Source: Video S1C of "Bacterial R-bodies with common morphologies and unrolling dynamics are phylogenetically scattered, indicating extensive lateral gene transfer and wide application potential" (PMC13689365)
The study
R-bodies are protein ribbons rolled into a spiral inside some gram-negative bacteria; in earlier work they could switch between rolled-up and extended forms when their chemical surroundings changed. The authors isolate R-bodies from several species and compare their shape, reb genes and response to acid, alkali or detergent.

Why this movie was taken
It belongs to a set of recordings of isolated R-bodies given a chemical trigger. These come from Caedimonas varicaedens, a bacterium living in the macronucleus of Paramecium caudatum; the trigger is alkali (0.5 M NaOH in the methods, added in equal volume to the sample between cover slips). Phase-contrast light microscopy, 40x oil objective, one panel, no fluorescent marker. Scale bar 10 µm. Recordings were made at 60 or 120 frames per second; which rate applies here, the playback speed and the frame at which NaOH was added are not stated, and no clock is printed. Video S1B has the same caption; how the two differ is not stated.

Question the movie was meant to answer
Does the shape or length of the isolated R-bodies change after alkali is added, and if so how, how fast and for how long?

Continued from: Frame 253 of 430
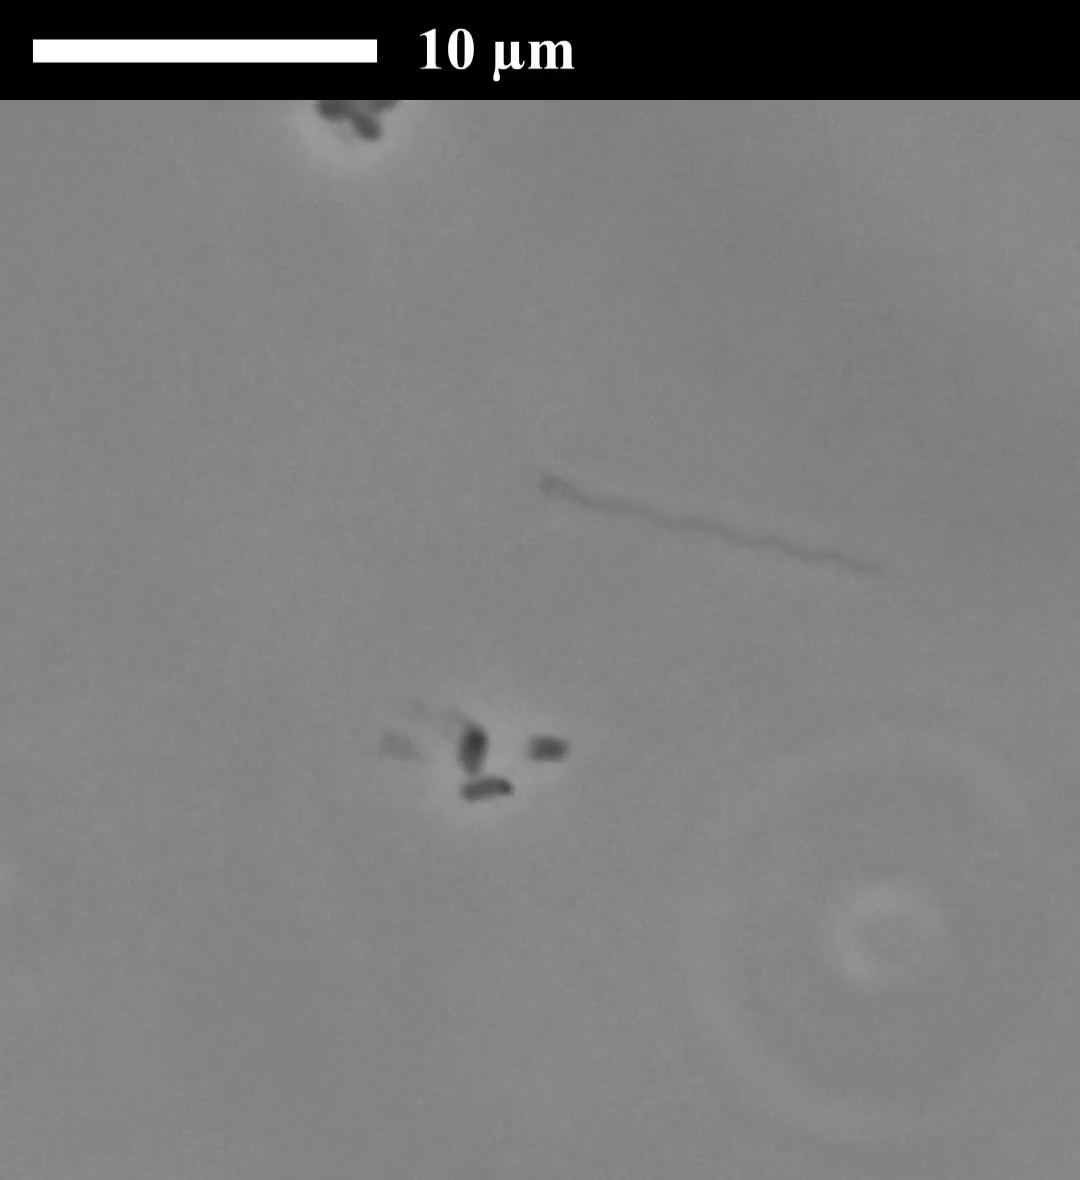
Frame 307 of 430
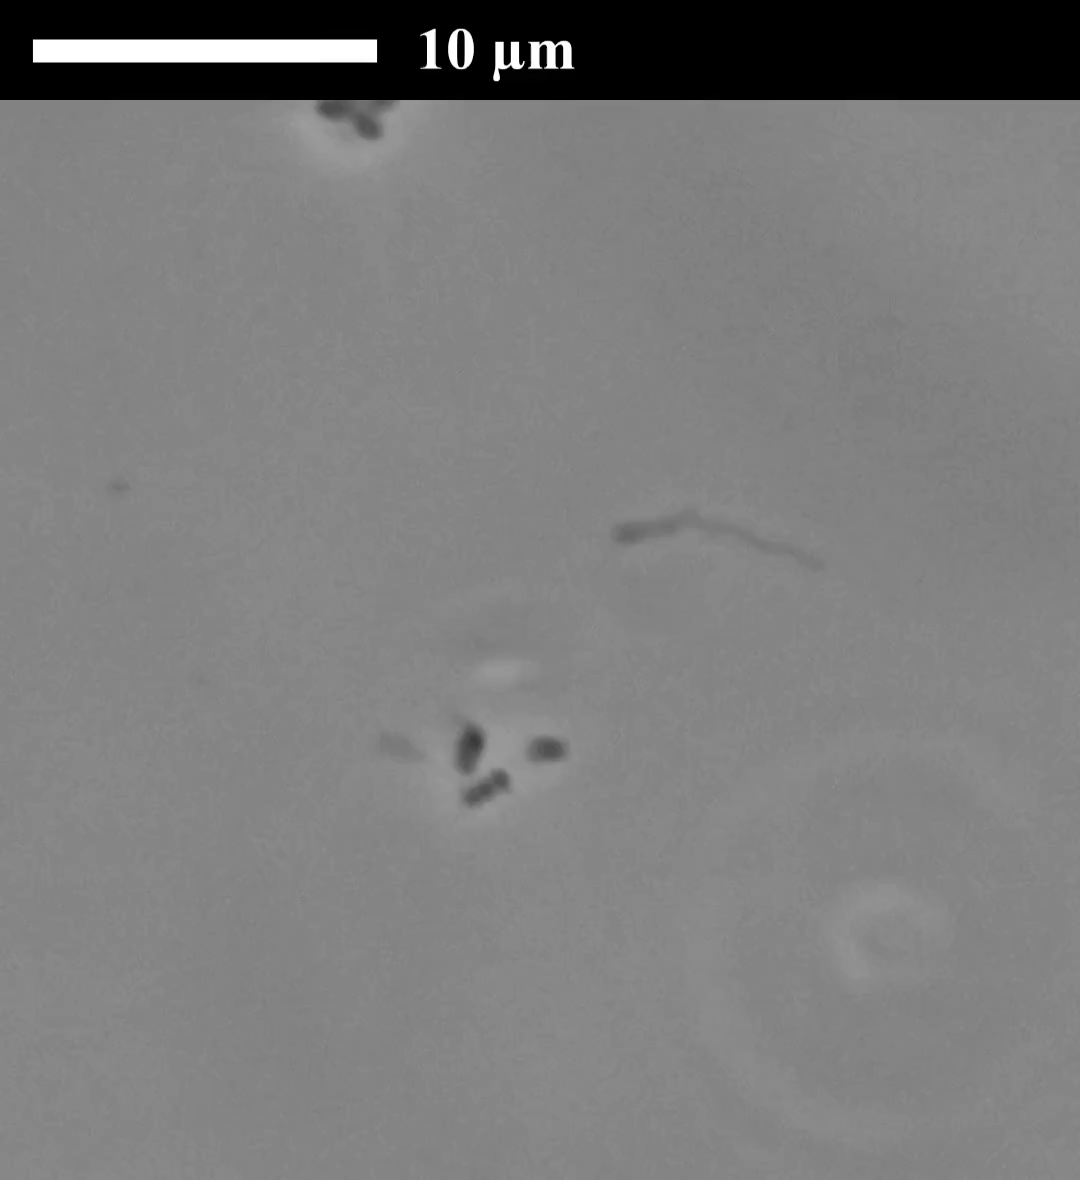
The first R-body now contracts strongly, so its extended form was only temporary. Its length along the bends falls from about 10.4 to 6.4 µm over 54 frames (0.45-0.9 s if none were dropped), roughly 2-4 s after release. Most of the loss comes between frames 271 and 298, far more slowly than the extension.

The change spreads from the hooked end, which thickens, darkens and folds back at a kink, then swings open. The dense segment grows to about 2.2 µm while the thin arm shrinks to about 4.1 µm and both tips draw inward. The thin arm keeps its earlier density up to an abrupt boundary with the thick segment, which carries more than twice as much phase contrast per micrometre. Ribbon is therefore probably being packed into a shorter, wider form at that boundary, with the hook as its onset. Tilt could exaggerate the shortening, but would not readily explain the thickening.

This may be partial rewinding, or collapse as strong alkali denatures the Reb proteins; no tight roll has re-formed. The cluster's members stay compact, its two-part rod only pivoting.

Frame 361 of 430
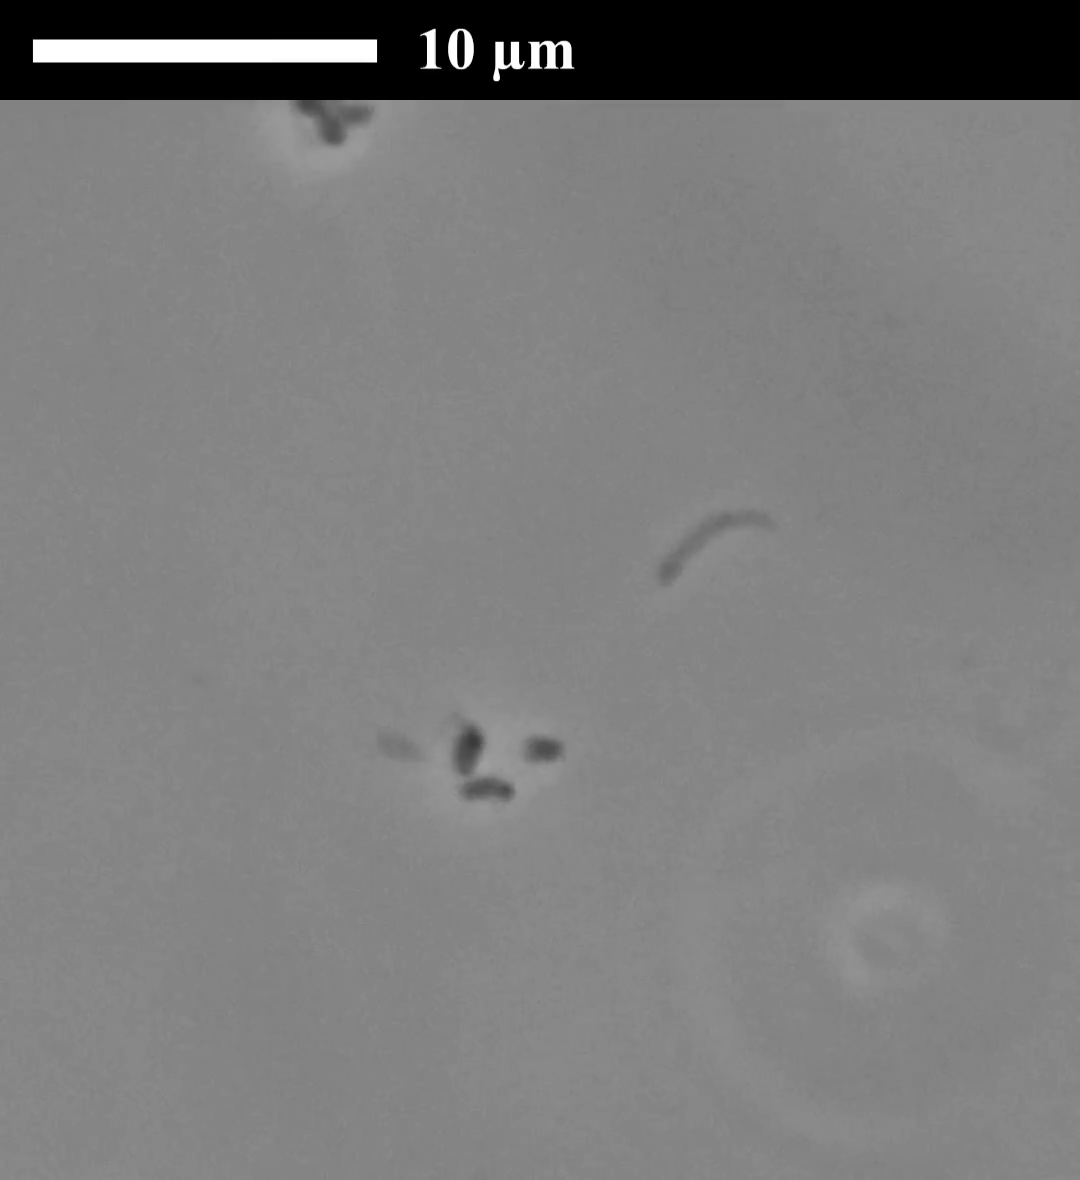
The first R-body keeps contracting as its remaining thin ribbon converts into the thicker form, starting from the end that hooked first. Its length along the bend falls from about 6.4 to 4.0-4.2 µm in 54 frames (0.45-0.9 s if none were dropped), slowing toward the end. The dense segment grows from about 2.2 to 3 µm while the thin arm shrinks from about 4 to 1 µm, and the kink smooths into a curved rod whose tips draw inward. The last micrometre is already intermediate in density. Around frames 313 to 322 the thick end swings briefly out of focus, so part of the rod is free to move in depth.

Roughly 3 to 4 µm of thin ribbon is lost for each 1 µm of thick form gained, against about 3 in the previous interval. The thick form carries about 2.5 times as much phase contrast per micrometre as the thin, and the summed contrast of the whole body hardly changes, so most of the protein is probably retained in a denser packing rather than dissolved. That, and the sharp boundary moving along the ribbon, favours an ordered change in packing over random collapse, although slow denaturation by alkali could also spread this way. The product is curved, paler and far longer than the original 0.7 µm roll, so this is not simple rewinding. The cluster's members still do not extend; the two-part rod only pivots and bends.

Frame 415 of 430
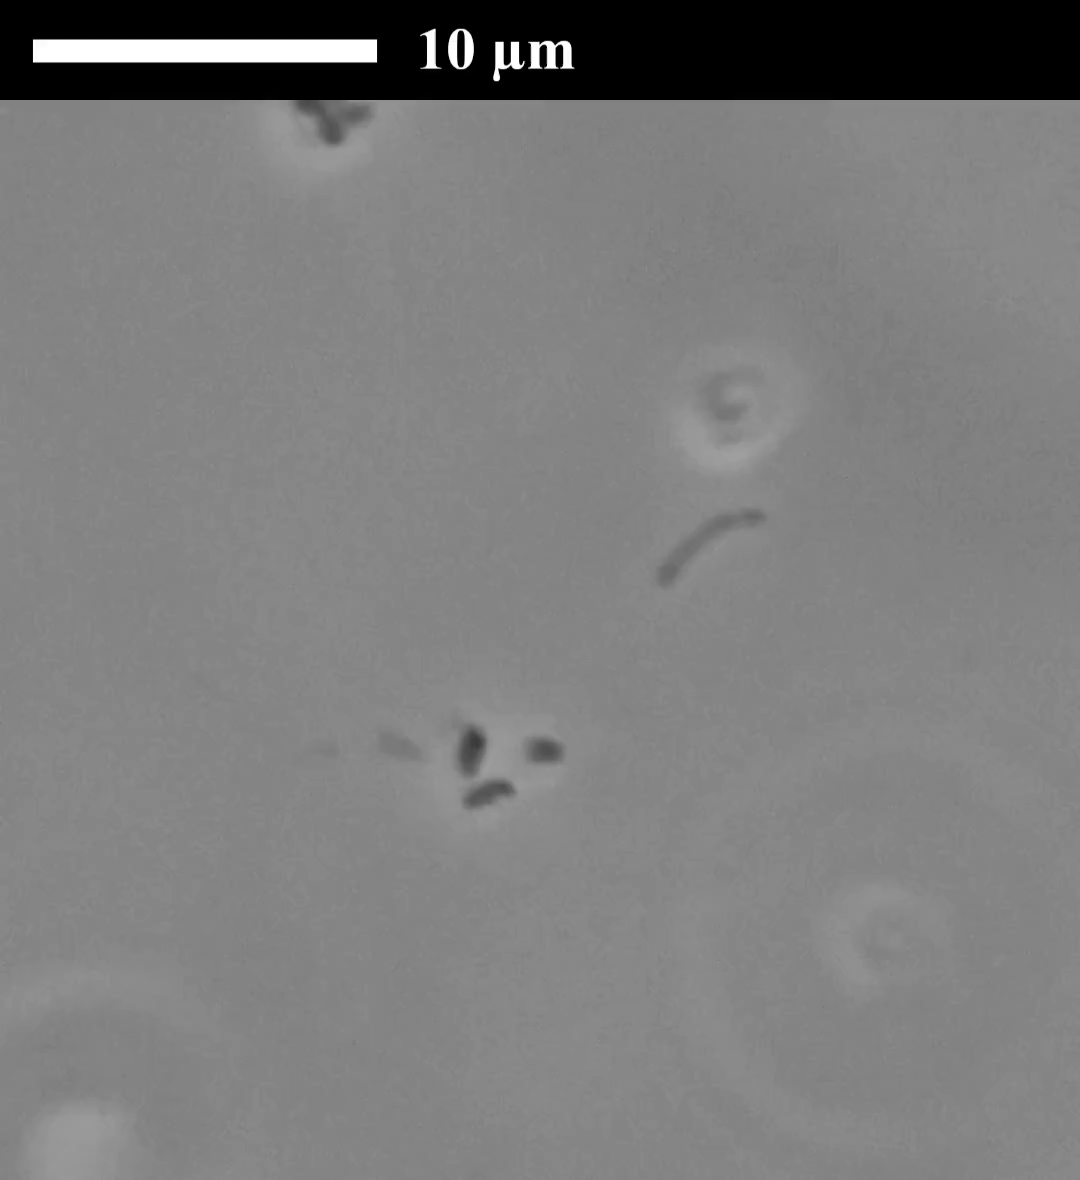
The first R-body finishes contracting and then stops. Its last thin arm converts into the thicker form, mostly within the first nine frames, and its length along the bend settles at about 3.7 µm, from about 4.0 µm. For the next 45 frames (0.4-0.75 s if none were dropped) it is a curved rod of even width with no measurable shortening, fading or fragmentation. The end that hooked first stays distinctly denser than the rest, perhaps because ribbon there packed more tightly. Contraction thus ends when no thin ribbon remains to convert, and the overall drop from about 10.8 to 3.7 µm is nearly threefold. The rod still gives about 85% of the summed phase contrast of the extended ribbon, so little protein has probably been lost. That supports one packing replacing another along the whole ribbon, though alkaline denaturation into a shorter, persistent form remains possible. Rewinding into the original 0.7 µm roll is not seen.

The rod stays in place while large particles pass nearby, so it is probably still anchored to the glass. The cluster's two-part rod bends and pivots, but its dense members still do not extend.

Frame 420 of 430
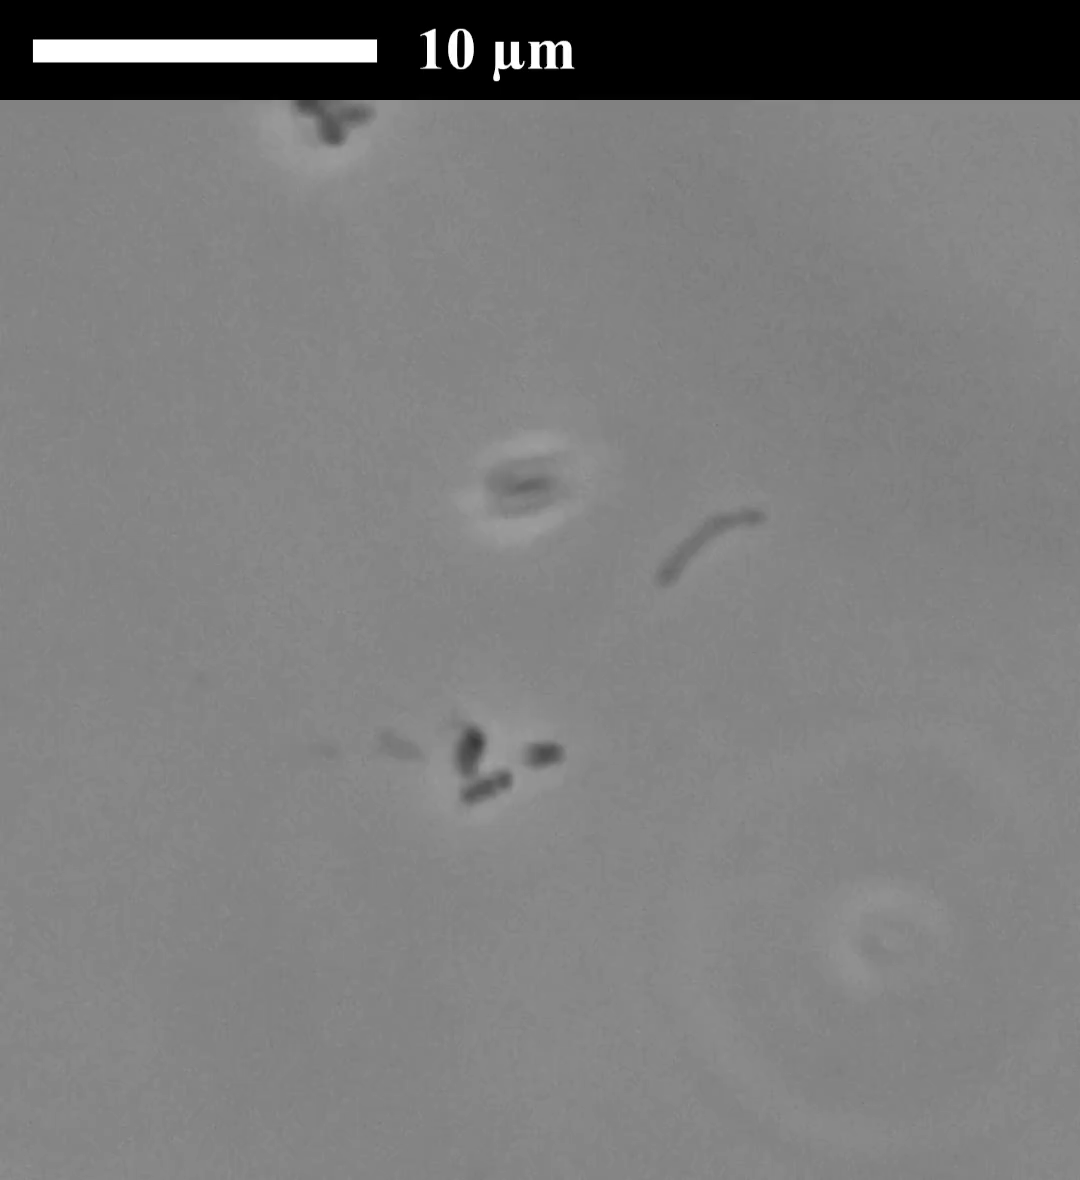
The first R-body stays in its contracted form: the curved rod remains about 3.7 µm long, equally thick and equally dark over these five frames (about 40-80 ms if none were dropped). It neither lengthens again, rolls up tighter nor dissolves. So short an interval adds little to the case that the thicker packing is stable, but it gives no sign of ongoing breakdown.

An out-of-focus particle sweeps about 6.5 µm past the rod, changing outline as it probably tumbles, while both ends of the rod stay fixed. Fluid is therefore still moving, at least at the particle's depth, and the rod is probably held to the glass or sheltered in slow flow beside it.

In the cluster, the two-part rod straightens slightly and shifts about 0.2 µm toward the dense roll without gaining length, as expected for flexibly linked fragments jostled by flow or Brownian motion. The dense members still do not extend.

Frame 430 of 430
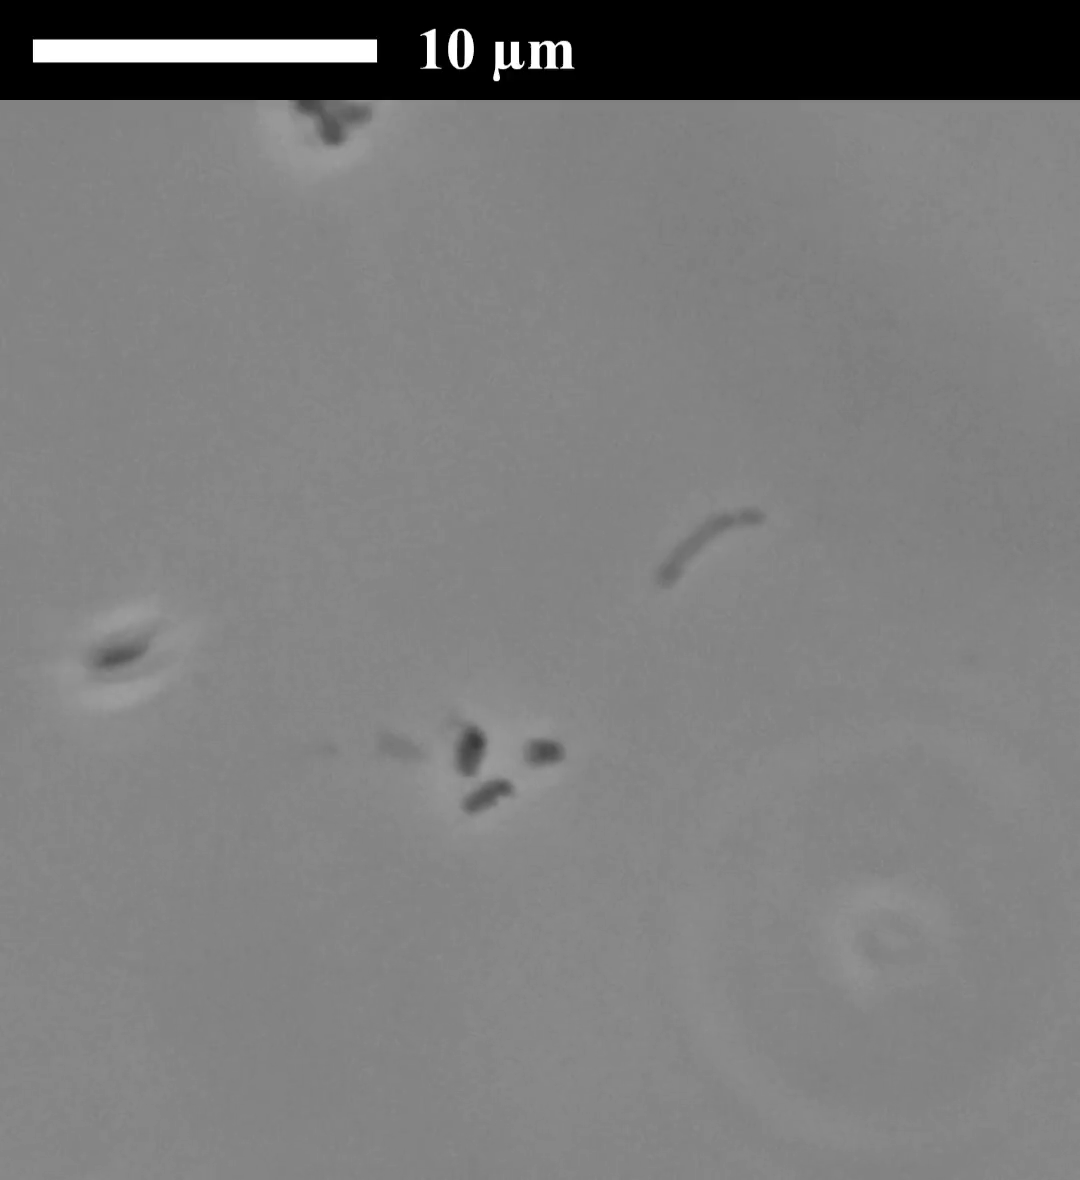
The contracted R-body stays in its thicker form to the end of the movie: the curved rod is still about 3.7 µm long, with both ends fixed and no fading or breakage. It has now held this form for about 60 frames (0.5-1 s if none were dropped), so it outlasts the contraction but cannot be called permanent. Meanwhile an out-of-focus particle tumbles about 12.7 µm downstream, which again suggests that the rod is anchored or in slower fluid near the glass.

In the cluster, the two-part rod flexes and ends about 0.25 µm farther from the dense body, undoing its last shift, as expected of jostling. Nothing there extends.

Overall, this R-body stayed rolled for 66 frames, extended almost fully within a few frames, held that form for about 1.4-2.9 s, then contracted more slowly without a return to the roll. The delay after NaOH is unknown, because its addition is not marked. Only one R-body was followed through contraction, so whether this ending is an ordered repacking or denaturation, and whether it is typical, remains open.

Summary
R-bodies are rolled protein ribbons whose packing depends on their surroundings, so they can move without a cell or ATP. Three isolated rolls, about 0.6 to 0.7 µm across, stayed compact until frame 66. They then extended in one-frame bursts, the first at frame 67 and the others at frames 73–74. The first reached about 10.8 µm, the others about 9.3 and 7 µm before drifting out of the field intact, each with a knob of coil apparently unreleased. Several similar filaments drifted through later, probably other extended R-bodies. Probably alkali altered charges between ribbon layers and freed stored strain.

The first ribbon stayed extended until about frame 240, or 1.4–2.9 s at 120 or 60 frames per second if none were dropped. It then contracted, mostly between frames 271 and 370 (0.8–1.7 s), as a thicker form spread from one end. It finished as a curved rod about 3.7 µm long, unchanged to frame 430. The rod kept about 85% of the extended ribbon's summed phase contrast, so it probably repacked rather than dissolved. The original roll did not re-form, and the cluster members never sent out a ribbon.

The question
The movie answers this partly. Shape and length clearly change: rolls become ribbons roughly 11 to 15 times longer than the rolls are wide (frames 66–82). Most visible lengthening comes in bursts of one frame (8–17 ms), with smaller gains over the next few frames. A passing particle moves evenly through the first burst, so missing frames do not explain it. Extension is temporary in the one R-body followed to the end: it holds for 1.4–2.9 s, then shortens nearly threefold (about frames 240–370), and the rod persists for the remaining 0.5–1 s.

In the other alkali recording, Video S1B, one roll also extends to about 9 µm within a few frames and keeps that length for the remaining 55 or so. It supports the extension but is too short to test the contraction.

The delay after NaOH is unknown because its addition is not marked. Without an untreated control, alkali as the cause rests on the experimental design. Absolute times, reversibility and the typical final state also remain open.

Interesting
1. The thick form spreads from the end that released its coil last, behind a sharp boundary, and about 3 µm of thin ribbon yields 1 µm of thick, about 2.5 times denser per length. This could be ordered repacking, or denaturation starting at a weak end. I am confident of the spread but unsure of its mechanism, from one R-body. Electron microscopy of fixed stages and returning the rod to neutral pH would help separate these.

2. Release comes in bursts and pauses, and two knobs recoiled about 3.4 and 2 µm against the drift. Strain may be released in segments, with drag or sticking causing the pauses. I am fairly sure of the steps but not their cause. Kilohertz imaging at varied viscosity and surface coating would test this.

3. Dense cluster members never sent out ribbon, although rolls on either side did. One only lengthened gradually, from about 1.0 to 1.35 µm by about frame 130, probably by tipping flat, possibly by slight loosening. They may have higher thresholds, be damaged or not be R-bodies. The third roll responded one frame after the second, although visible drift would need more than five frames to cover the distance, so NaOH arrival alone is a poor explanation of the order. Graded NaOH in a flow cell with a pH dye and Reb antibody labelling could distinguish these.

